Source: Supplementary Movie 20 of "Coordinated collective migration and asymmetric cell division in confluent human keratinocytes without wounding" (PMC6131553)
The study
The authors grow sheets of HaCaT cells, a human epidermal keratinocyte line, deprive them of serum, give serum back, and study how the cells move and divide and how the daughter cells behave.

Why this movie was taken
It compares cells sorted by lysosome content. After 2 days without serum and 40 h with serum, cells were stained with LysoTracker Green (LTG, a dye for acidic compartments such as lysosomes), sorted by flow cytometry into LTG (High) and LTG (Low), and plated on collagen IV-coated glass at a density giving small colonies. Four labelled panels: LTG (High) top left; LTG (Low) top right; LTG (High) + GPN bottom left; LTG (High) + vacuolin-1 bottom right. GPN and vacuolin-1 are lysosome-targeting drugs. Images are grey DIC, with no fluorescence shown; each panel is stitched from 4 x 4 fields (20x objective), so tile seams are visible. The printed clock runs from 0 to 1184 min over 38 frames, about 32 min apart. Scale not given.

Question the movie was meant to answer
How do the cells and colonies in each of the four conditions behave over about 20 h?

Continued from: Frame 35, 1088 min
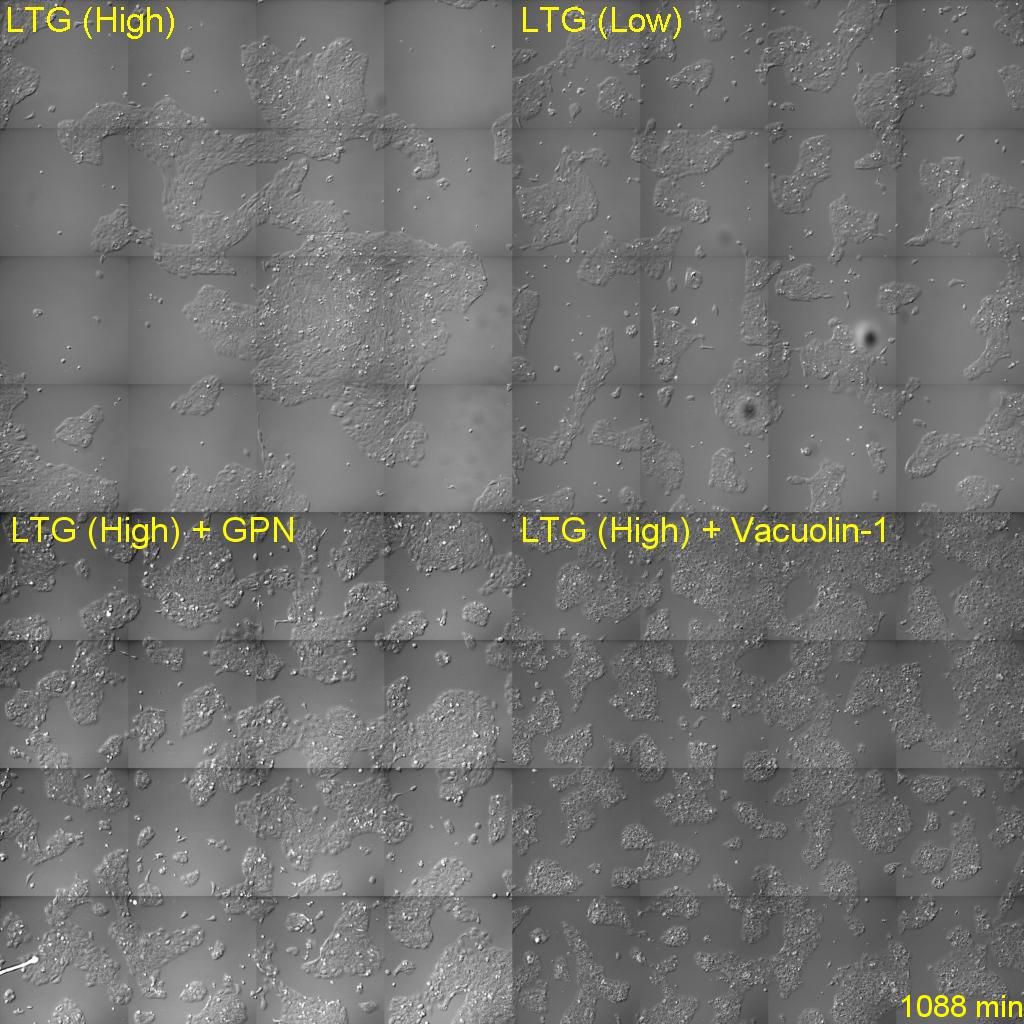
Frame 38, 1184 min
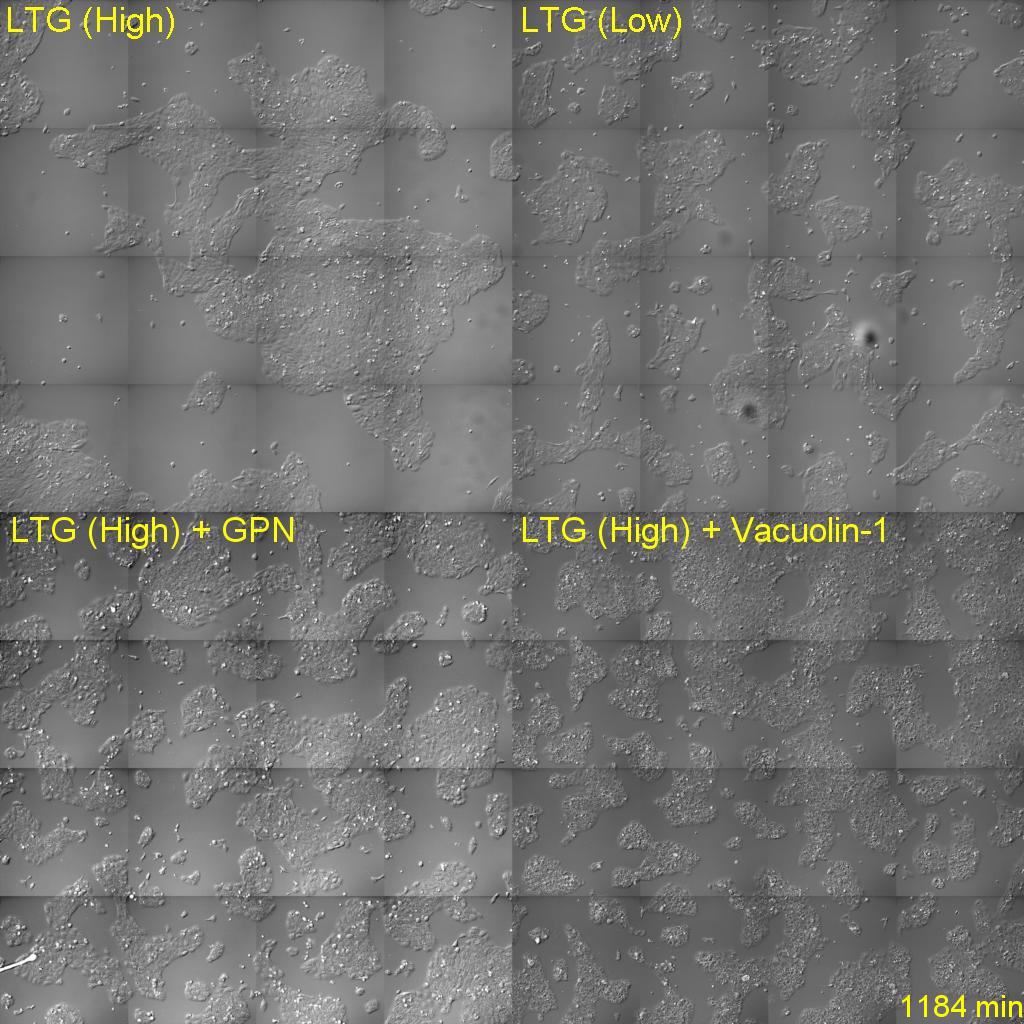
The LTG (High) keratinocytes finish by tightening their linked colonies into one connected mass. The sheet keeps travelling toward the network while the lower arm of the branched colony swings down and fuses with the sheet's side lobe, and the compact upper block broadens into the network below it. The thread to the colony beneath snaps and retracts, and a side island stays apart from the network with only a few cells lying between them, so tension probably still breaks weak links as stronger junctions spread the load.

LTG (Low) cells keep fusing: a long streak joins the band at its base and neighbouring islands pair up, yet their colonies stay scattered. GPN-treated islands merge with close neighbours, including a narrow one reaching a large mass, while compact cells persist. Vacuolin-1 cells close short gaps, but isolated islands barely move.

Over about 20 h, High cells move fastest, Low cells about half as far in each half hour, and drug-treated cells about a third as far or less. This supports a lysosomal contribution to collective movement, perhaps through adhesion turnover. Starting cover was similar, so plain sparseness is a poor explanation, but initial clustering, other traits sorted along with lysosome content, and drug toxicity remain alternatives.

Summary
HaCaT keratinocytes crawl on collagen IV through integrins and, in epithelia generally, hold neighbours with cadherin junctions and desmosomes, so traction by some cells can move a whole group. At 0 min LTG (High) cells formed many islands among singles, while LTG (Low) cells were mostly singles, chains and small clumps, although both covered a similar area. By 320 min High colonies were travelling, stretching and fusing. By 640 min they formed a broad network. By 960 min the mid-well mass was a compact sheet whose sides had been converging; it then travelled as one aligned group and by 1184 min had joined the network above. About half the ground occupied at the start, including much of the crowded lower edge, was left bare while total cover ended where it began, so migration and contraction explain the gathering better than division. Low cells assembled more slowly into scattered bands and islands. GPN-treated cells fused locally and reshaped their colonies. Vacuolin-1-treated cells closed short gaps while many colonies stayed in place. Adhesion and actomyosin tension probably drive this remodelling, but neither is imaged.

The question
The movie answers partly. It shows how colonies behave: High cells travel farthest and merge into the largest linked mass (0, 320, 640, 960 and 1184 min). From 480 min on, High cells shift about twice as far per half hour as Low cells and about three times as far as drug-treated cells. Low cells move and merge but remain in scattered colonies. GPN-treated cells merge mainly with close neighbours. Vacuolin-1-treated colonies move least; the arched colony is recognizable from 320 to 1184 min. This fits a lysosomal contribution to long-range collective movement, and both drugs also slow glioma cells (PMC3461042). It does not prove one, because initial clustering differs, drug toxicity is uncontrolled, GPN may act through pH and ER calcium rather than lysosome rupture (PMC6382017), there is one field per condition, and lysosomes are not imaged. Individual cells and divisions cannot be followed at this magnification and interval.

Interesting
First, High colonies both fuse and part. A forked colony lost its long arm by 640 min, touched the mid-well band at 672 min and had released it by 704 min, and a thread to the colony below was lost by 1184 min. Traction may outpull young junctions. I am fairly sure of the partings, unsure of the cause. E-cadherin imaging with traction microscopy, with and without blebbistatin, would test it.

Second, drug-treated colonies cover more substrate while staying in place: cover rises by about a quarter with vacuolin-1 and about a fifth with GPN, whereas untreated High and Low cells end near their starting cover. Spreading or division may continue while travel is blocked, or untreated colonies may simply pack more tightly. I am fairly sure of the coverage, unsure of the cause. Nuclear tracking with EdU and cell-area measurements would separate these.

Third, some GPN colonies become rounded and smooth-edged, such as the uppermost disc by 1088 min, whereas High colonies often stretch into streaks. GPN may weaken leader-cell polarity; the low motility of a compact colony could look the same. I am only tentatively confident. Imaging Rac activity and paxillin turnover at colony edges, with GPN washout, would test it.

